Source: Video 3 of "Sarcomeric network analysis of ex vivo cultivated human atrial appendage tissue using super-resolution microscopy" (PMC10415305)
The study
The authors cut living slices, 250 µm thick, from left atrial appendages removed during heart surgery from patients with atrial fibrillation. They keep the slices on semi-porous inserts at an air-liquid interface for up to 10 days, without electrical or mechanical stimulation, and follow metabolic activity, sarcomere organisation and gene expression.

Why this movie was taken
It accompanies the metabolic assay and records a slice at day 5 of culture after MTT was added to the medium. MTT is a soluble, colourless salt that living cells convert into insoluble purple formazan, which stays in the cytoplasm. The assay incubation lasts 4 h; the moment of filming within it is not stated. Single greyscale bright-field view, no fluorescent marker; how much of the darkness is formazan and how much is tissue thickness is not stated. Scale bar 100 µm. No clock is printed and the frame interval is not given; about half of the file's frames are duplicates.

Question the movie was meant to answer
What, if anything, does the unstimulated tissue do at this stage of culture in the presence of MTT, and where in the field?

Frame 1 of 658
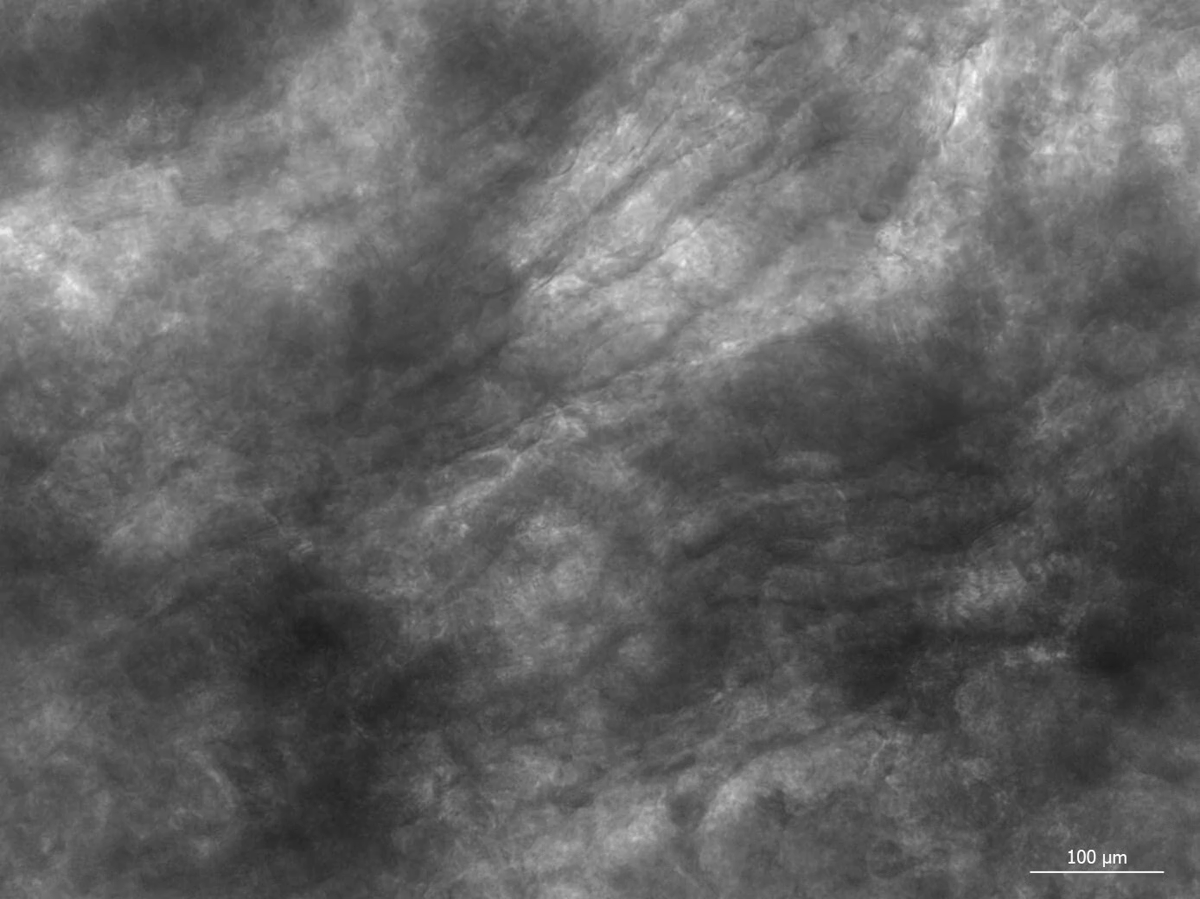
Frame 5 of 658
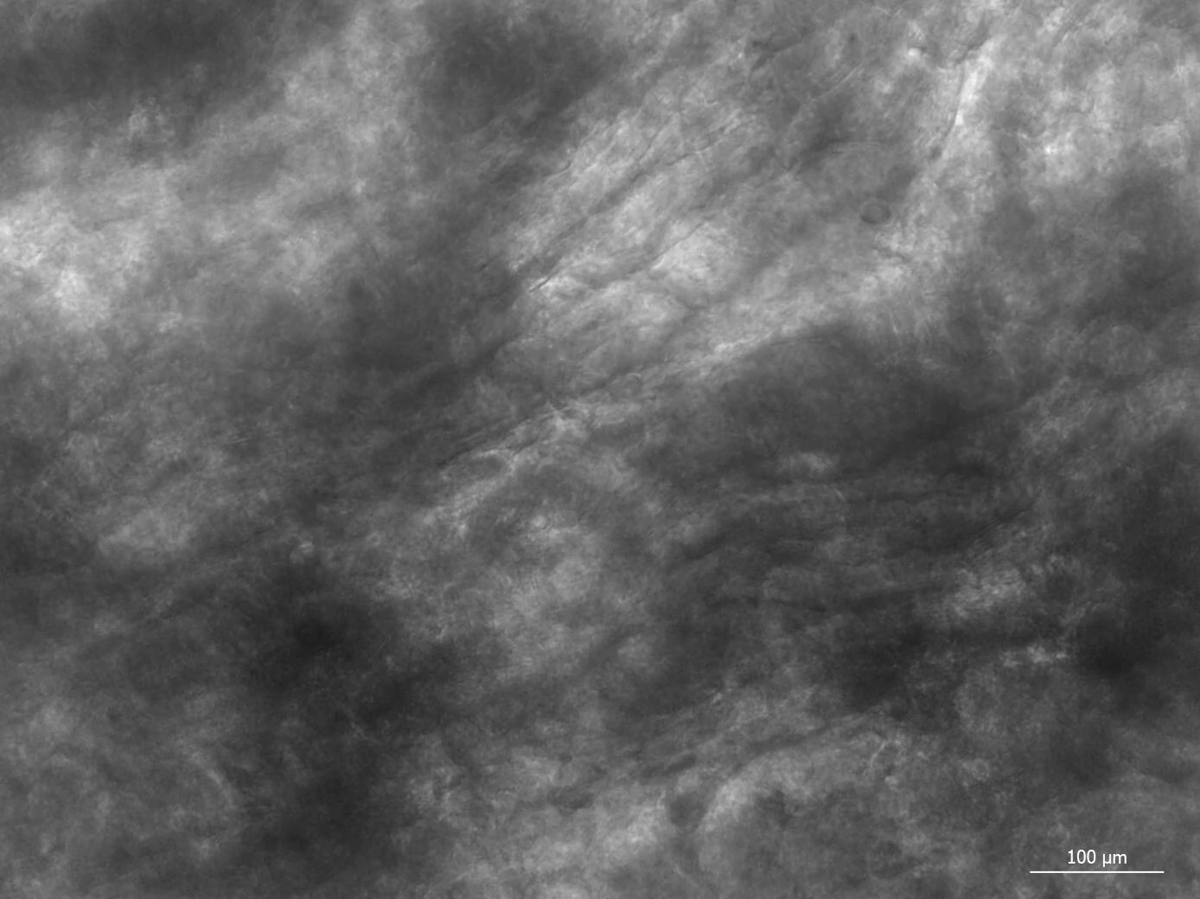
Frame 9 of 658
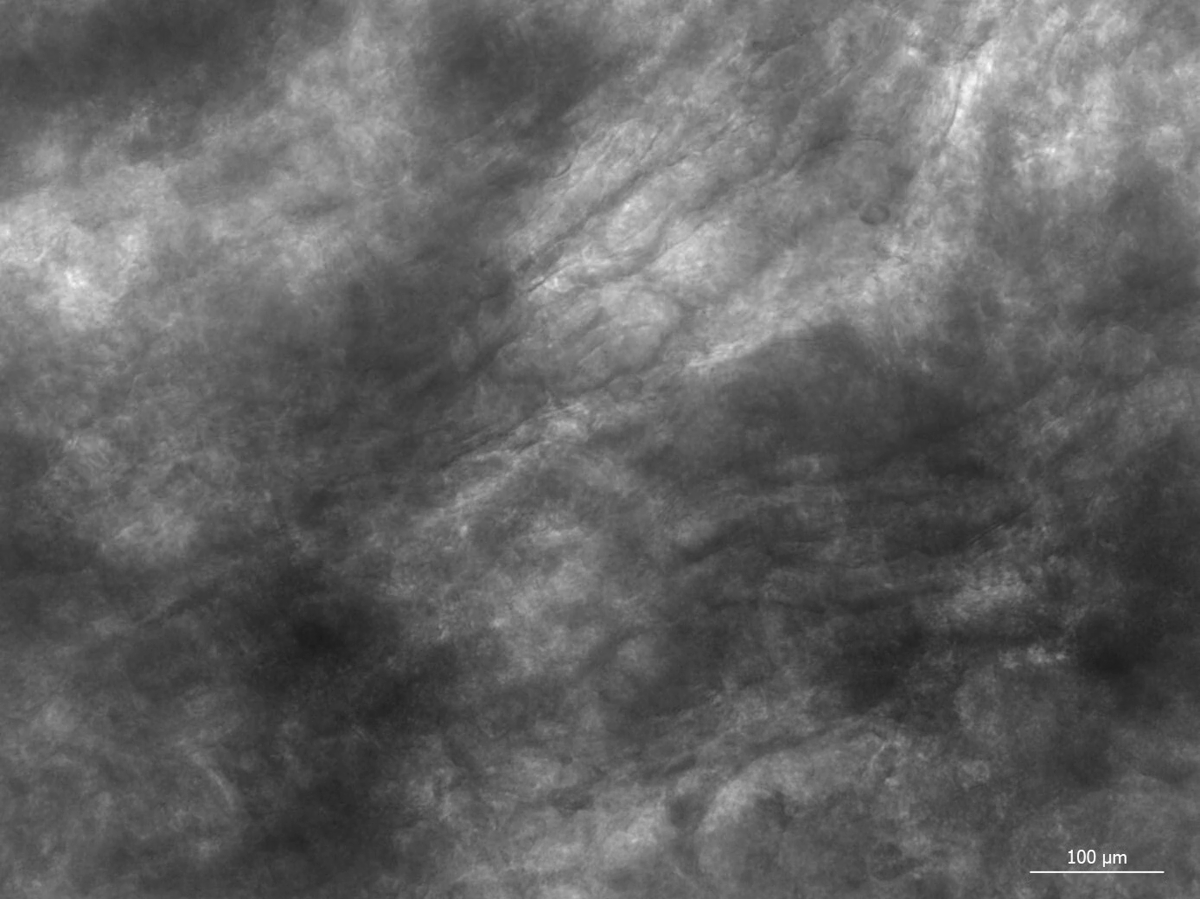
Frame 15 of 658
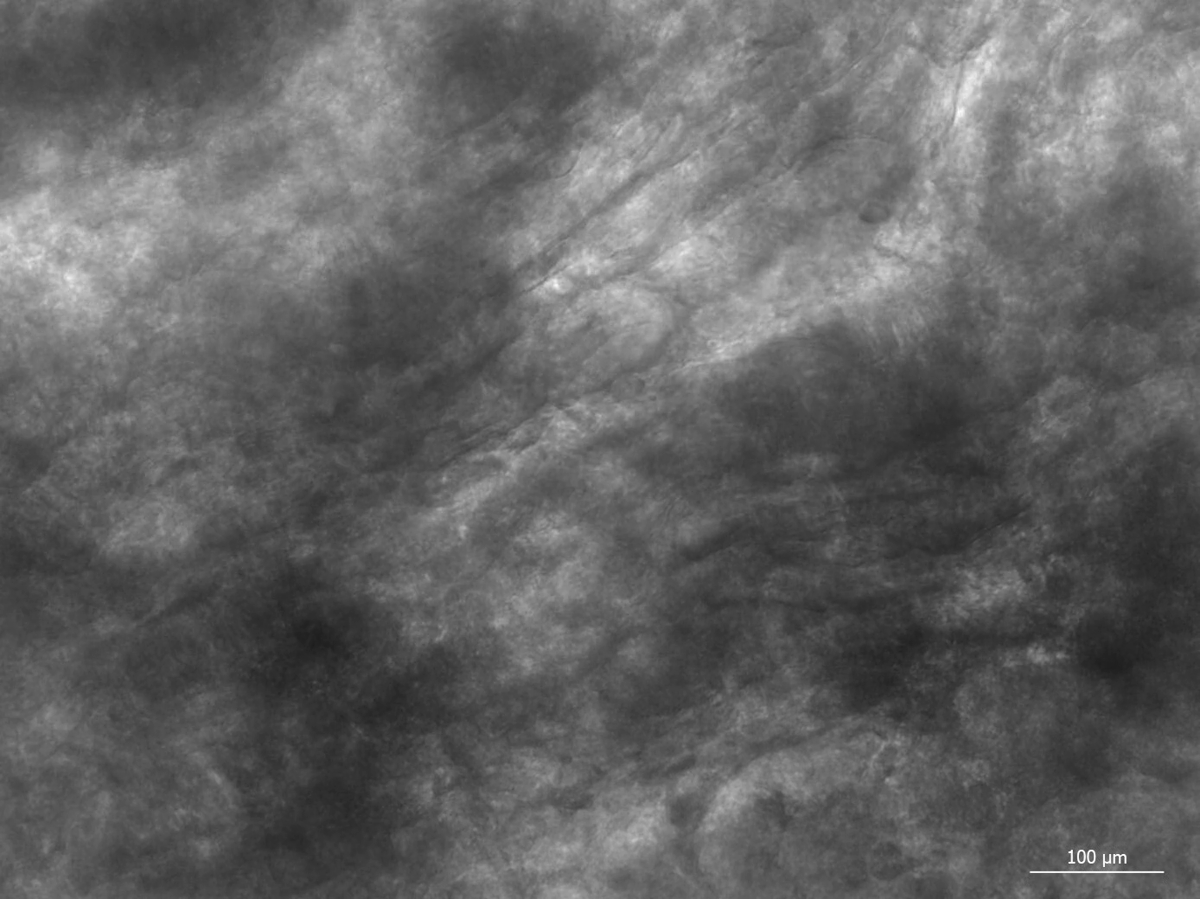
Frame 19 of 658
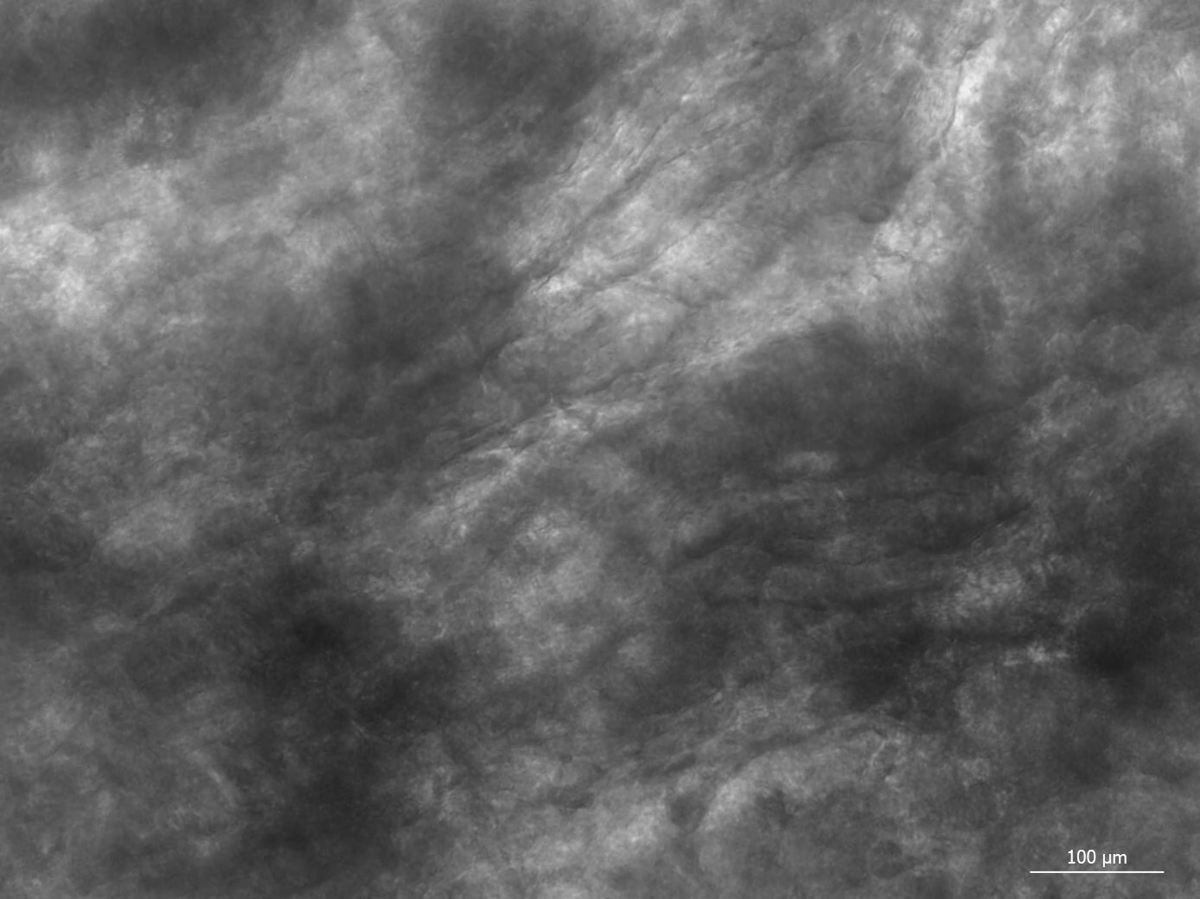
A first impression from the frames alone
Fine-scale motion without common timing may be asynchronous calcium-driven shortening of single cells or small groups, not a conducted beat. The notes show a preferred cycle of about 18 file frames. Single intervals run from 8 to 34, neighbouring strand regions soon lose step, and strands rarely return to the same configuration. The kymograph shows irregular streaks of uneven strength, not evenly repeated bands. From other work, unstimulated cardiac muscle can release calcium spontaneously from the sarcoplasmic reticulum cell by cell, giving unsynchronised local shortening that makes the tissue shimmer without an action potential crossing it. I infer that part of this slice may be in that state. It would explain a preferred period with poor spatial coherence better than one pacemaker. Calling every cycle a beat would then overstate electrical excitability at day 5. Axial motion through focus can also mimic lost synchrony.

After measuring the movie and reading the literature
Heart slice shimmers without a shared beat
In one film of a five-day-old slice of human atrial muscle, the whole field keeps moving but places more than about a fifth of a millimetre apart keep almost no common timing, so the film shows many local movements and not one field-wide heartbeat; what drives them was not tested.

What could not be tested comes first. There is no voltage, calcium, drug, depth or timing information, and no MTT-free slice at day 5. The film is one field of one slice, so the counts below are of tissue blocks about 30 µm wide.

The slice moves almost everywhere: 630 of 630 blocks move above noise, 291 by more than 1 µm, strongest in the light strands and the pale tissue to the left. Part of this must be passive dragging. Blocks share a preferred cycle near 18 file frames with ragged intervals (5-95% 12-40 frames).

They scarcely share phase. Correlation drops below 0.3 within 210 µm for 626 of 630 blocks, and none of 630 keeps a mean correlation above 0.2 with tissue beyond 300 µm. Allowing a delay, or using coherence at the 18-frame cycle, does not restore it. Independence is not complete: 22-30% of distant pairs exceed the surrogate limit where 5% is expected. But a common beat carrying a tenth of the movement would have been noticed, and the one whole-field bounce has a slower rhythm.

The repeat is mixed. The day-0 film is also short-range, 610 of 630, though its movements are tiny. The day-3 film is not: 461 of 630 blocks stay correlated at distance, which shows the test can find coordination. All three films share a cycle of 8-10 distinct frames. Movement is six- to sixteen-fold larger in the MTT film, but that comparison is between single slices.

The reading I keep is many small contracting units with separate clocks. A conducted atrial impulse would cross this field in milliseconds (established knowledge). The cause is open. Calcium release confined to single cells is the best precedent: unpaced mouse pulmonary-vein muscle in slices ripples asynchronously in just this way, and injured rat heart does so during terminal calcium overload. Against it, the paper's Figure 4 shows RYR2 message falling more than tenfold by day 5, and I found no travelling delay. CX43 message is about halved, so small isolated groups firing their own action potentials remain a serious rival.

The paper calls the slice "beating" and the activity "electrical", while stating that physiological assays were not part of the report. None of its five figures plots movement. The first reader's observation is confirmed and its warning against counting cycles as conducted beats is supported; its calcium mechanism is plausible but untested. This is a human example of a known behaviour. The deciding experiment is timed voltage and calcium imaging with and without MTT.

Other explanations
1. Small islands of cells, electrically separated, each firing its own action potentials; about 0.3 (raised). For: same mechanical picture; cutting and AF scarring can separate cells; CX43 message is about halved by D5 (about 1 to 0.5, Fig. 4f); RYR2 loss disfavours calcium release. Against: the text regards CX43 as relatively maintained; protein and coupling untested.
2. One conducted beat disguised by mechanics, direction or depth; about 0.07. For: overlapping layers in a 250 µm slice; weak excess far correlation (22-30% of far pairs above surrogate 95th percentile); S2 shows long-range coordination. Against: 0 of 630 blocks keep far correlation above 0.2; a 10% common beat would be visible; local sharpness, a focus proxy, is also short-range (0.115 to 0.058, surrogate 0.054). A strongly nonlinear distortion by depth is not excluded.
3. Micro-reentry or fibrillation; about 0.03. For: AF donors. Against: patches far smaller than a plausible wavelength (established knowledge).
4. Stage, codec or duplicate frames; about 0.02. Against: distinct frames, movement about 10x noise, different in different places, rigid bounce has another rhythm. A 4-frame sharpness cycle is probably codec.
5. Subtype of calcium drive: terminal calcium overload or MTT exposure; not separable. For: large movement in the only MTT movie; disordered sarcomeres at D5 (Figs 2, 3). Against: speed falls only 1.36 to 1.33 px per kept frame, over unknown time.

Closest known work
Nearest, opened: PMC3930634. Mouse pulmonary-vein sleeve muscle in unpaced lung slices: asynchronous ripples of contraction along individual cells (0.6-1.3 Hz), calcium waves stopping at a cell border, own rhythm per cell. Same: atrial-type muscle slice, no pacing, uncoordinated local contraction. Differs: mouse, fresh tissue, calcium imaged and drugs used. What is left as new: one human left atrial appendage slice at culture day 5 in MTT, with measured loss of synchrony; no new mechanism.
PMC9842683 (opened): saponin-injured rat heart, 131 waves/min/cell with asynchronous oscillatory contraction. Differs: acute injury, ventricle.
PMC6062622 (opened): rat trabeculae with isoproterenol and caffeine, calcium release first asynchronous, then synchronised.
PMC9985600 (opened): human atrial slices, some contracting spontaneously before pacing; synchrony not described in passages read.
PMC12212253 (opened): no match. PMC8105719, PMC8616167, PMC9313410: listed only, not opened.

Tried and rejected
- Travelling-wave signature along and across fibres: peaks at zero lag, no V-shaped delay. Against a resolved calcium wave; frame rate and shared mechanics could hide one.
- Fibre-direction strain: negative correlation along fibres at 30-60 µm, but finite differencing alone can produce it; not claimed.
- Field-mean speed: Neff about 89; CV 0.060 exceeds surrogate 0.013, as local correlation (and any weak shared part) would give; its periods (4 and 8 file frames) are not the 18-frame cycle.
- Far-pair excess over surrogate, 22-30% instead of 5%: against full independence. Median subtraction and weak elastic coupling may contribute; not separated.
- Raw SVD first mode 22.6% before removing common translation; the translation is a slower bounce.
- Brightness falls 4% in S3 but 2.3% in MTT-free S2, so it does not show formazan build-up.
- "630 of 630 moving" also holds in S1 and S2, where compression makes the noise floor too low; only the S3 count is used.
- Search for an MTT effect on heart contraction: nothing relevant.

